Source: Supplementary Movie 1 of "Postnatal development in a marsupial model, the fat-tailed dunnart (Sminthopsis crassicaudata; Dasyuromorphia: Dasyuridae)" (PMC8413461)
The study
The authors build a staging series of postnatal development in the fat-tailed dunnart, a small carnivorous Australian marsupial born after about 13.5 days of gestation. They use photographs, histology, bone and cartilage staining and microCT, with emphasis on the skull, jaws and limbs.

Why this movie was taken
It is part of the description of the outward form and behaviour of the young on the day of birth (D0), when marsupial newborns must reach the pouch and attach to a teat. It shows one whole newborn from the breeding colony, removed from the pouch and placed in culture medium. It is a single colour view against a dark background, with the animal seen from the side. No genetic alteration, stain or fluorescent marker is mentioned for this movie, so the colours are presumably natural. There are no labels, clock or scale bar in the frames shown; frame interval, playback speed and magnification are not given.

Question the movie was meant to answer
What movements, if any, does a newborn dunnart make after removal from the pouch, and which parts of the body move?

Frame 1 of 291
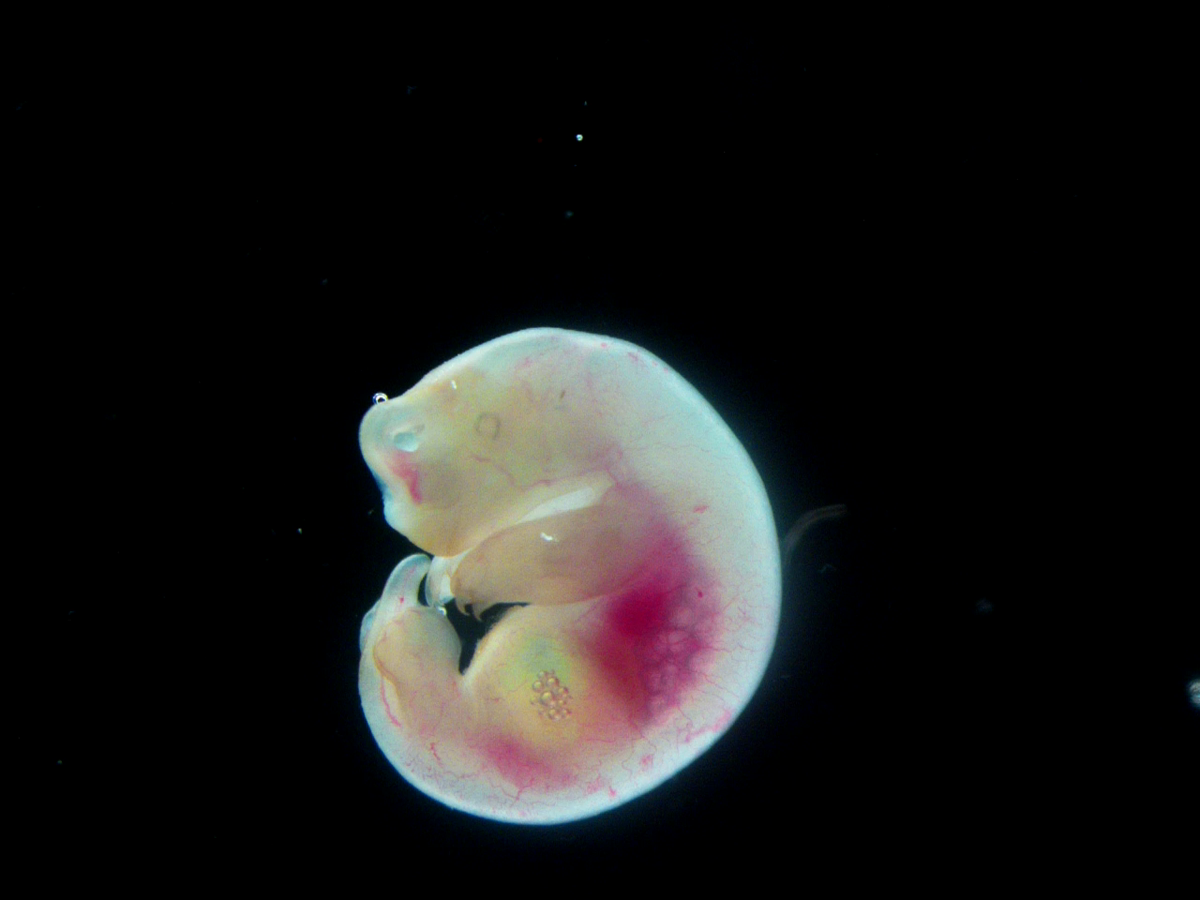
This newborn dunnart is a nearly embryonic animal with a few systems matured early for the journey to the pouch and attachment to a teat. In marsupial newborns generally, spinal and brainstem circuits drive forelimb climbing and oral attachment, while the hindlimbs lag. The body shows that imbalance: the forelimb is thick and already clawed, whereas the hind end is small and curled toward the head, with a paddle-like hindlimb beside the tail; in other dunnarts of this age the two are still partly fused (PMC5589244). The nostril is open, but the eye is only a faint ring beneath the skin.

The skin is so thin that blood in surface vessels and deep organs supplies natural contrast. The intense red region behind the forelimb probably combines heart, liver and lung circulation; the rounded pale compartments along its dorsal side are probably large, simple air sacs. Newborn dunnarts are reported to rely almost entirely on the skin for gas exchange (PMC3548826), which this thin, vascular body wall would suit. The cluster of round bodies in the abdomen probably lies in the gut and could be gas or milk fat.

Removed from the pouch and placed in medium, the animal now lies strongly flexed, its forelimb held under the jaw. Its vessels are blood-filled, but one frame cannot show heartbeat, breathing or muscle activity. The movie tests which parts can move without the mother.

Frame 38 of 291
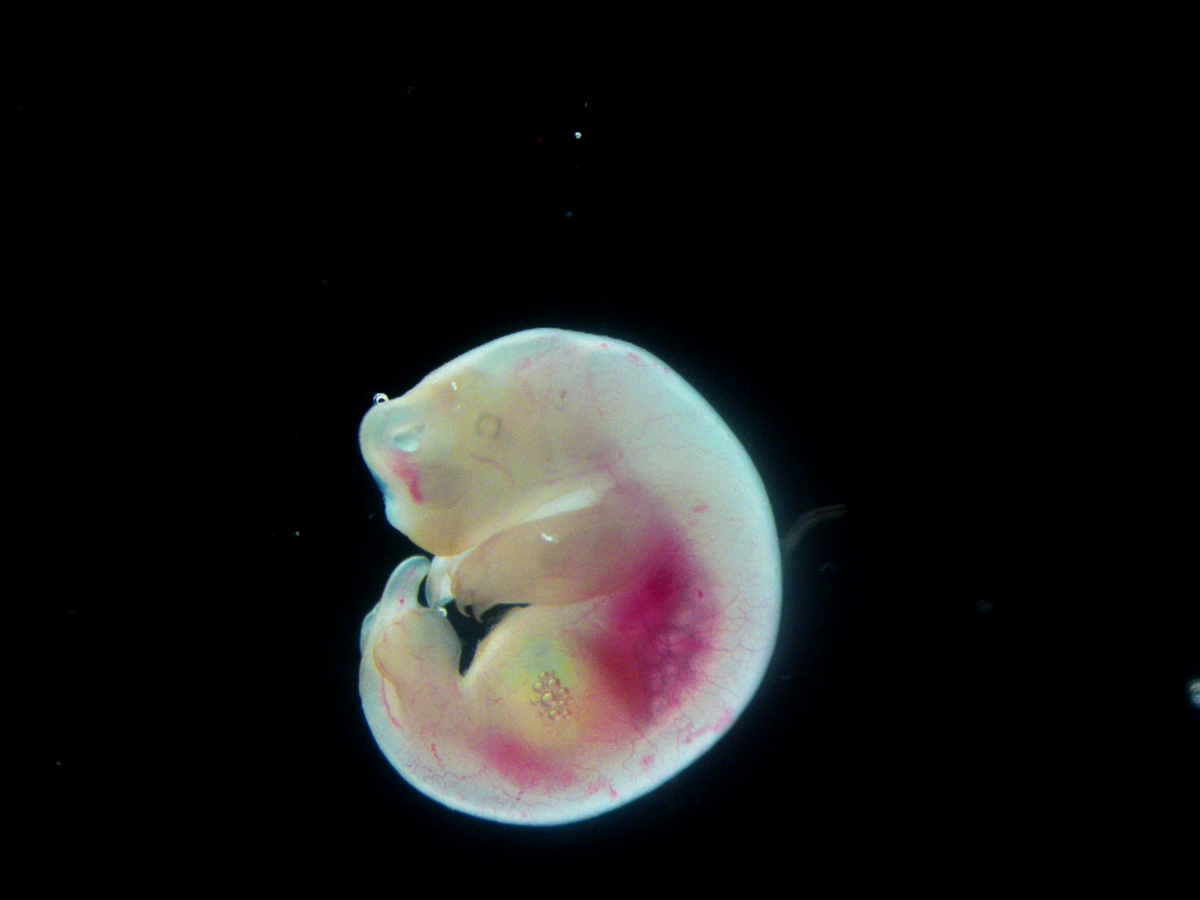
The newborn's heart is beating, and its neck already makes small, brief movements. The snout lifts soon after the start, carrying the eye region with it; as it falls back, the skin vessel behind the neck slides toward the head and the hind end moves slightly the other way, so the trunk opens a little. Two shallow tucks of the head and another small lift follow. Each displaces the snout by only one or two hundredths of the body's length and fades within a few frames. These fit brief bursts in neck and upper trunk muscles, probably from brainstem or spinal circuits; forelimb, claws and jaw show no separate action.

Behind the forelimb, the darkest pool of blood gathers near the liver border, drains toward the shoulder over about six frames, stays there, then returns to the liver side within one or two. It does this at the start and twice more, about 13 to 14 frames apart, and lies nearer the shoulder now. The alternation fits blood passing between heart chambers: the liver-side pool is probably the filled ventricle, and the shoulder-side pool the atria.

This helps separate the organs grouped together: the shifting part is probably heart, the steadier wedge beside the abdomen liver, and the pale compartments lung. The air sacs show no clear inflation cycle, so breathing is not evident here.

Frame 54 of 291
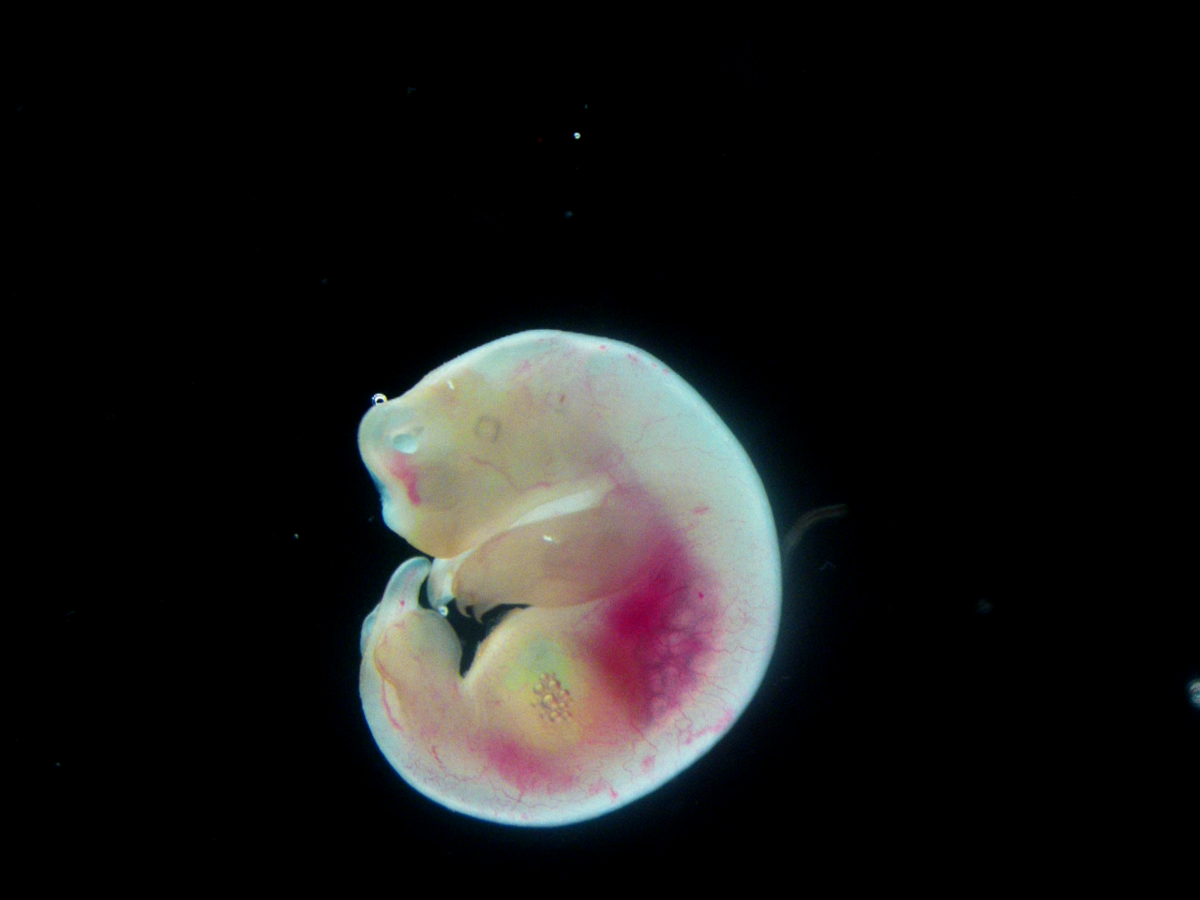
The newborn's heart completes another filling and emptying cycle while the head makes one more small tuck. Blood first lies toward the shoulder, then gathers within two frames into a compact, dark pool nearer the liver, where the ventricle is probably filling. It drains back over about six frames to a shoulder-side pool, probably blood collecting in the atria, before the liver-side pool returns in the current frame. One filled state follows the last after about 13 frames, like the cycles before it. The passage from filled to empty is followed through intermediate steps, so a faster beat is unlikely to be hidden between frames, but without the recording speed this gives no rate.

The snout and eye region drop briefly during the first filling and recover over several frames, while trunk and hind end stay nearly still, so the neck probably does the work. The second filling begins with the body quiet, so the heart does not need that movement. A breath shoving the heart aside would be expected to move the body wall or reshape the air sacs, and neither visibly does so. In mammals generally, cardiac muscle generates its own rhythm, whereas limb and jaw muscles need motor commands.

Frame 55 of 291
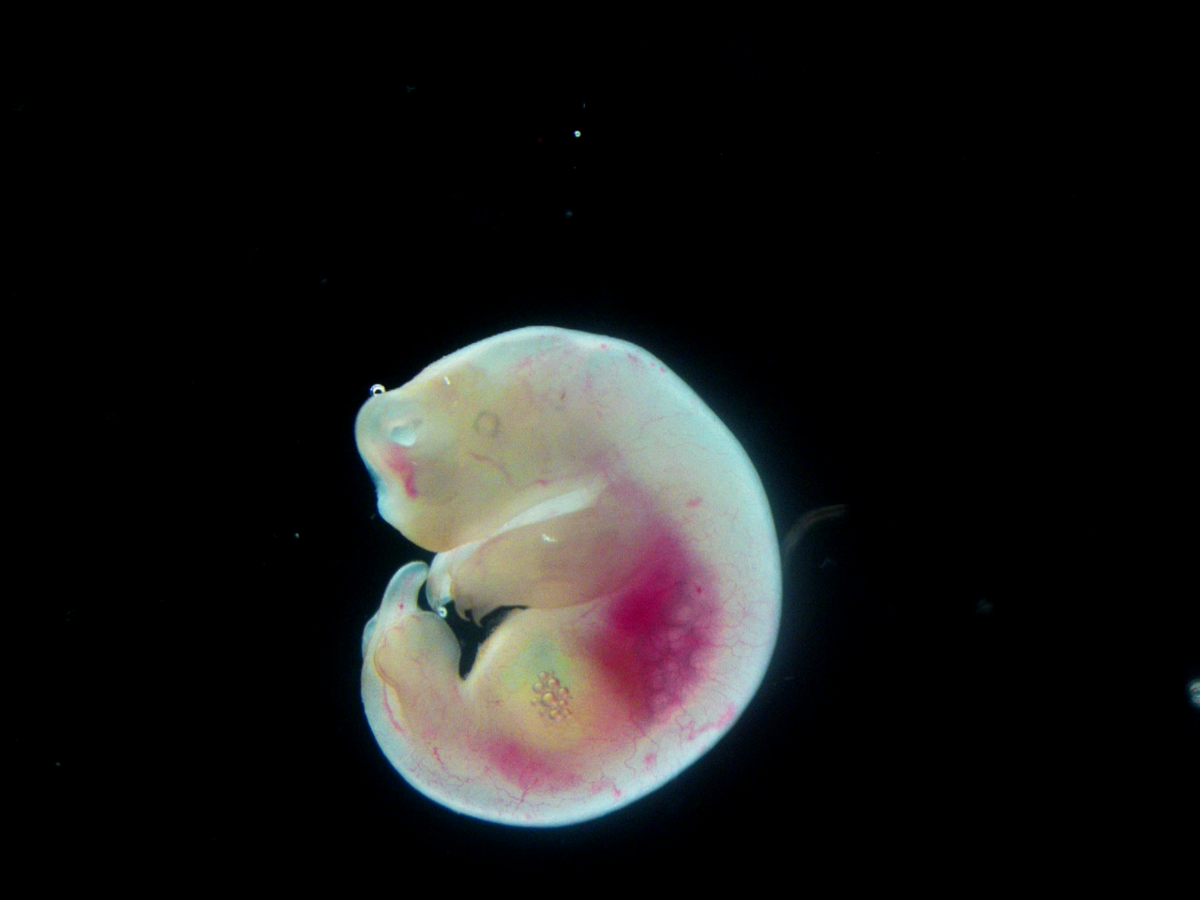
The newborn makes its clearest body movement so far: the neck extends and the curled trunk opens. The snout lifts most, the eye region less and the crown least, so the head is pivoting on the neck. The rump shifts the other way, widening the gap between jaw and hind end. Specks in the medium barely move, which argues against drift of the whole view.

The back outline behind the neck flattens, and a small skin vessel there shifts toward the head. This fits dorsal neck and upper trunk muscles shortening, probably under brainstem and spinal drive. The hind end may simply be carried by the trunk. The same combination appeared more weakly near the start, so it is probably a repeated pattern and not an isolated twitch. In marsupial newborns generally, raising and swinging the head accompanies forelimb crawling and the search for a teat, but here the forelimb and claws hardly move and the mouth shows no clear opening.

The dark blood pool remains near the liver, so this single step adds nothing about heart phase.

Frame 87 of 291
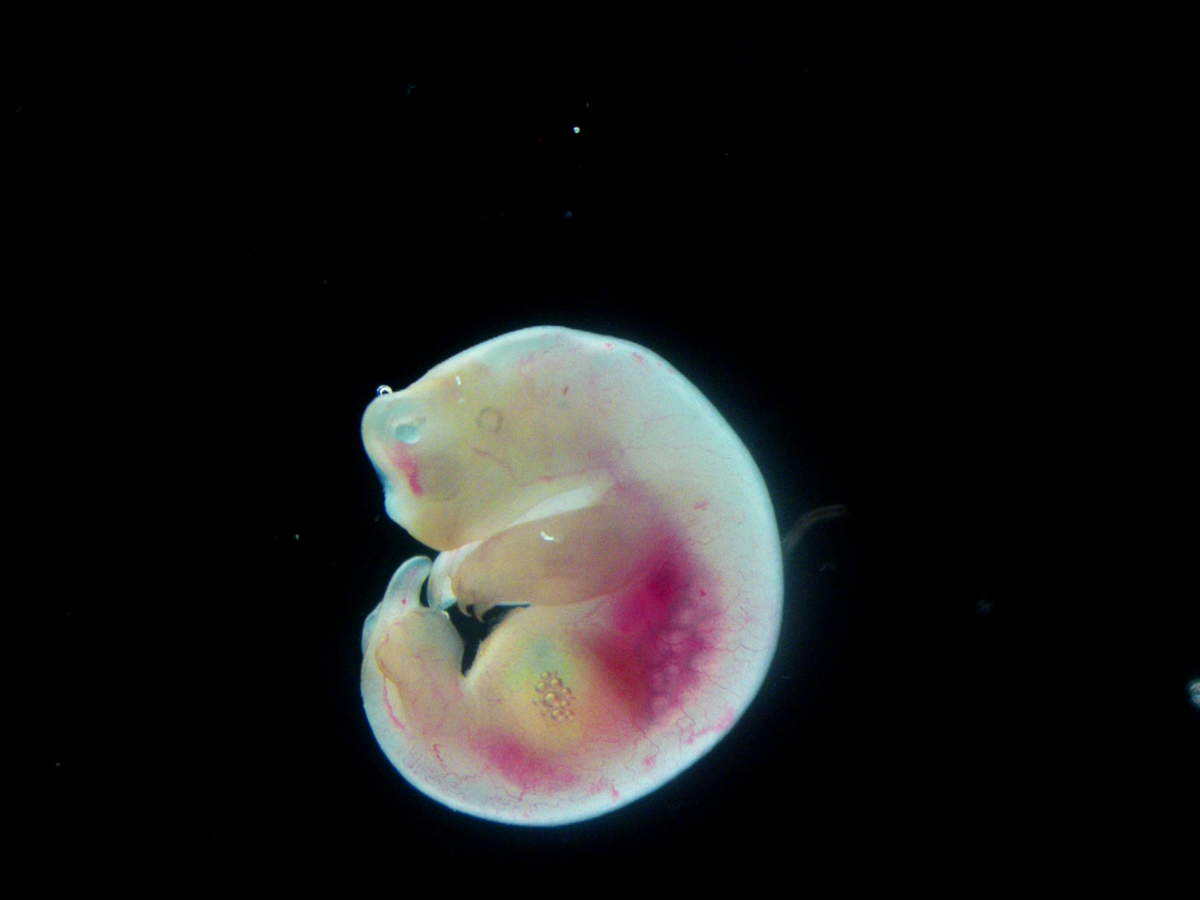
The newborn keeps making brief neck and trunk movements separated by quiet. The opening of the trunk is held for a frame and relaxes; the head then lifts a second time with the hind end nearly at rest, and drops back in a single step. Later the head tucks briefly and recovers, the trunk opens again only weakly, and in the current frame the snout is high once more while the upper back rises much less. Some movements therefore involve the trunk, while others are mainly pivots at the neck.

Short bursts like these suggest phasic activation of dorsal and ventral neck muscles, probably from brainstem or spinal circuits, and not a held change of posture. They cannot show deliberate teat-searching; spontaneous twitching remains possible. The forelimb and claws hold still and the mouth shows no clear opening.

The heart drains from its filled state, then fills and empties twice more before the current frame, when blood lies toward the shoulder. Movements occur at several different points of this cycle, so no fixed link between head and heart is evident.

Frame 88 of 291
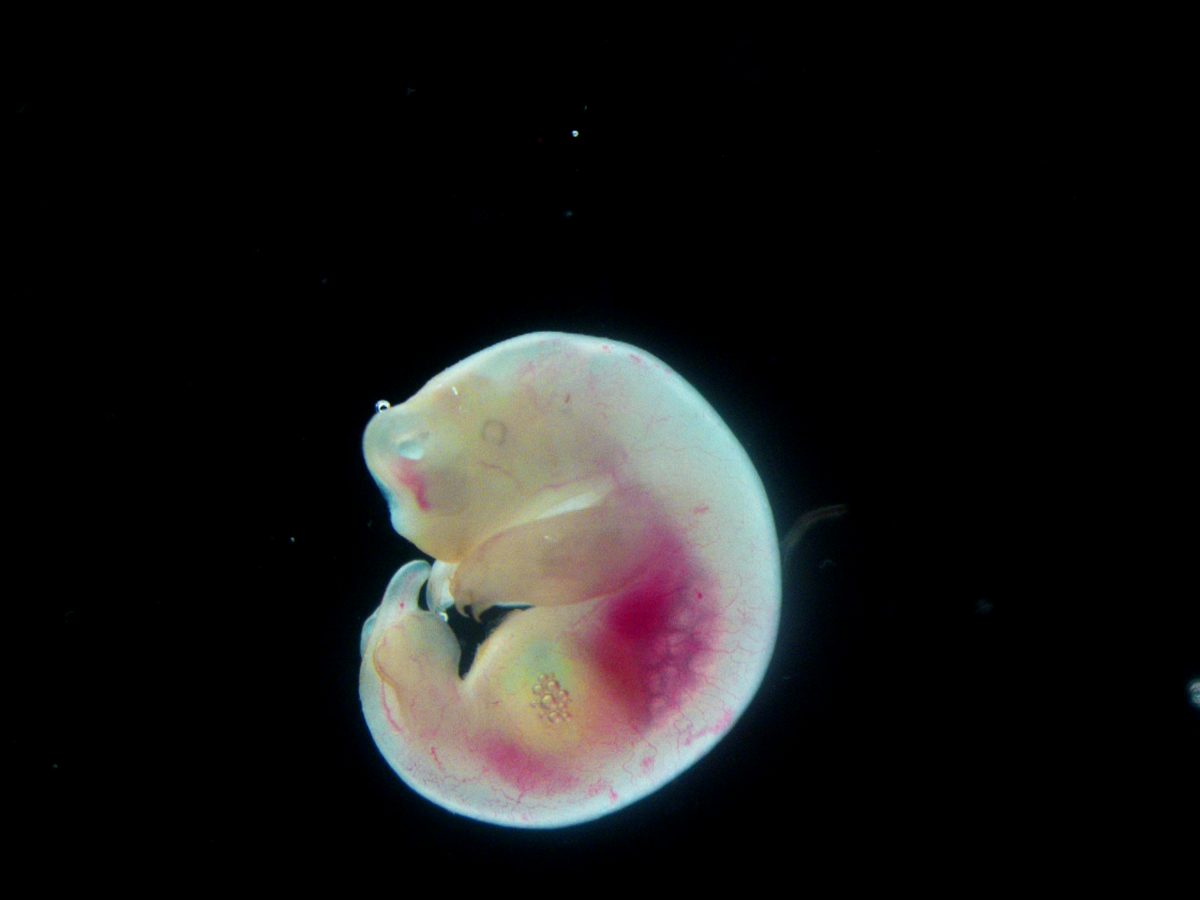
The newborn's raised head is now back in flexion. Snout and eye region drop by similar amounts and the skin vessel behind the neck by less than half as much, while the chin tucks toward the chest and narrows the pale cleft above the forelimb. This is again a pivot at the neck. The claws barely move and the hind end and abdomen shift only slightly, so the trunk probably takes little part.

The return probably reflects relaxation of the extensor muscles after a brief burst. Elastic recoil of the soft, curled neck could restore the posture, though active flexors could also pull the head down; the view cannot separate them. Its speed should not be trusted: the heart reaches its next filled state about four frames early, with its shoulder-side phase cut short, so the recording probably skips a few frames here. The mouth shows no clear opening.

The heart's blood, spread toward the shoulder a frame ago, now forms a compact pool nearer the liver, probably as the ventricle fills. An early beat is possible, but the head changing abruptly at the same step favours missing frames.

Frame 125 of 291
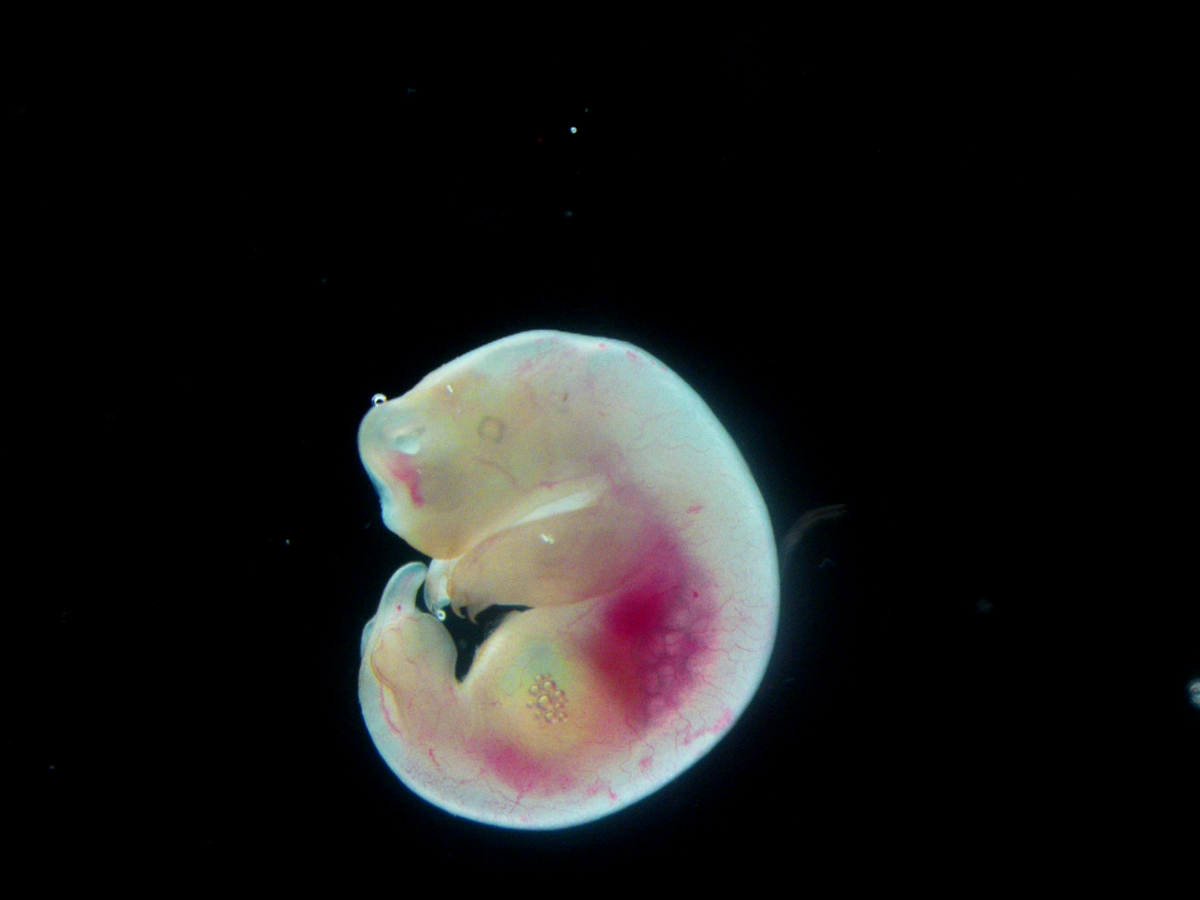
The newborn recovers from the tuck and then makes several more small movements while its heart keeps a steady cycle. Snout and eye region rise out of flexion over a few frames, and the pale cleft above the forelimb reopens, by elastic recoil or weak extensor tone. The head lifts slightly once more, later tucks briefly and recovers. In the last few frames it lifts a little again and the trunk opens: the skin vessel behind the neck slides toward the head and the hind end moves the other way, as in the earlier openings. Dorsal neck and upper trunk muscles are therefore probably activated together again. Claws hold their arrangement, and no mouth opening is evident.

The heart's compact pool near the liver drains over several frames, uncovering a steadier, browner wedge that is probably liver, then re-forms twice about 13 frames apart. The next emptying appears within one frame and the following filling comes early, where the recording probably skips a few frames; an irregular beat is the less likely reading. The ventricle is filled again in the current frame.

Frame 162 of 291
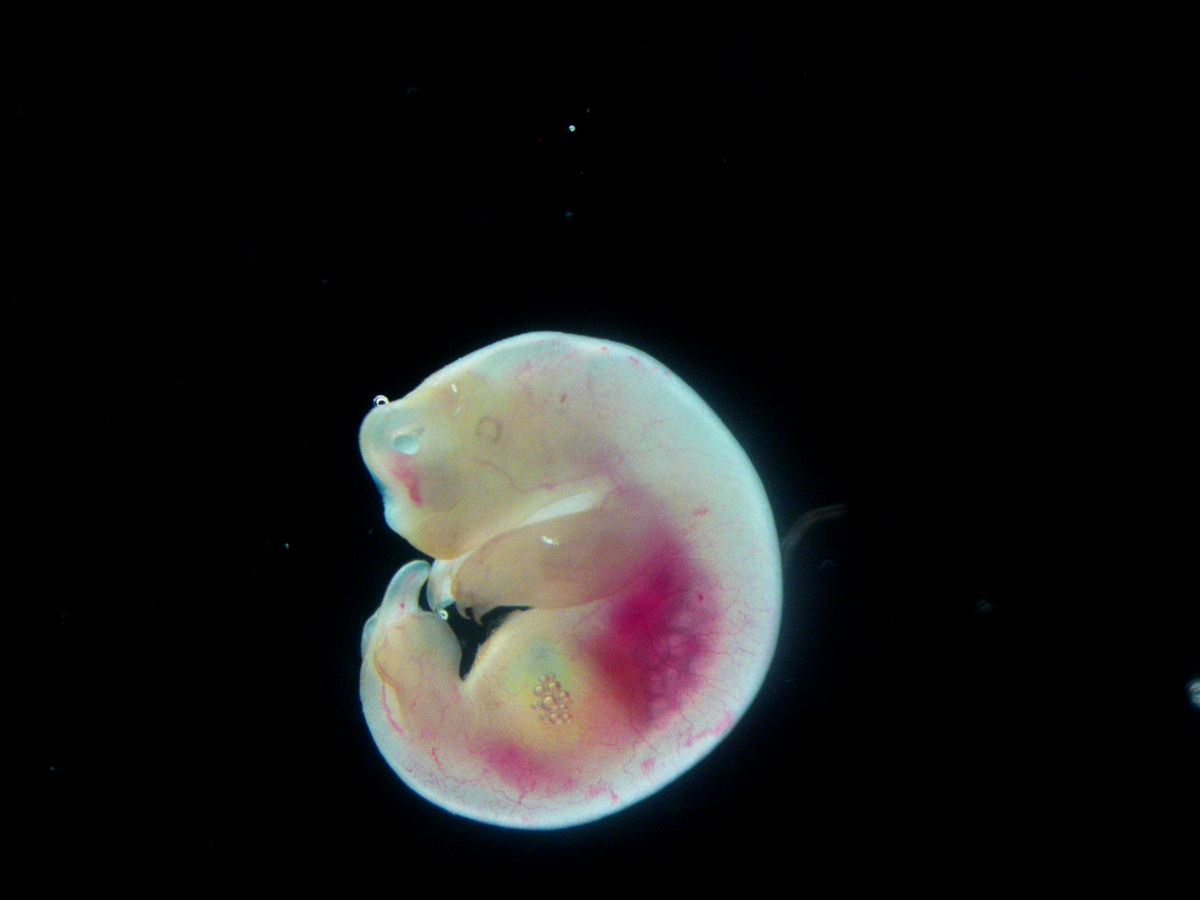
The newborn settles from the last trunk opening, then repeats it more strongly before coming to rest. The head lifts first, snout most and eye region less; a frame or two later the skin vessel behind the neck is furthest toward the head and the hind end has shifted the other way, before both return over several frames. This is close to the clearest earlier opening, so brief joint activation of dorsal neck and upper trunk muscles is again likely, and a passive wobble is a poor explanation. One weaker shift of the body follows later. The forelimb, claws and mouth show no separate action.

In the heart, the filled pool drains, re-forms as the head lifts, and drains again. A third filling has only begun when the pool is abruptly back toward the shoulder, probably because a few frames are missing, and a fourth follows. In the current frame blood is leaving the liver side, so the ventricle is probably emptying. The air sacs show no inflation cycle of their own, so no breathing is evident.

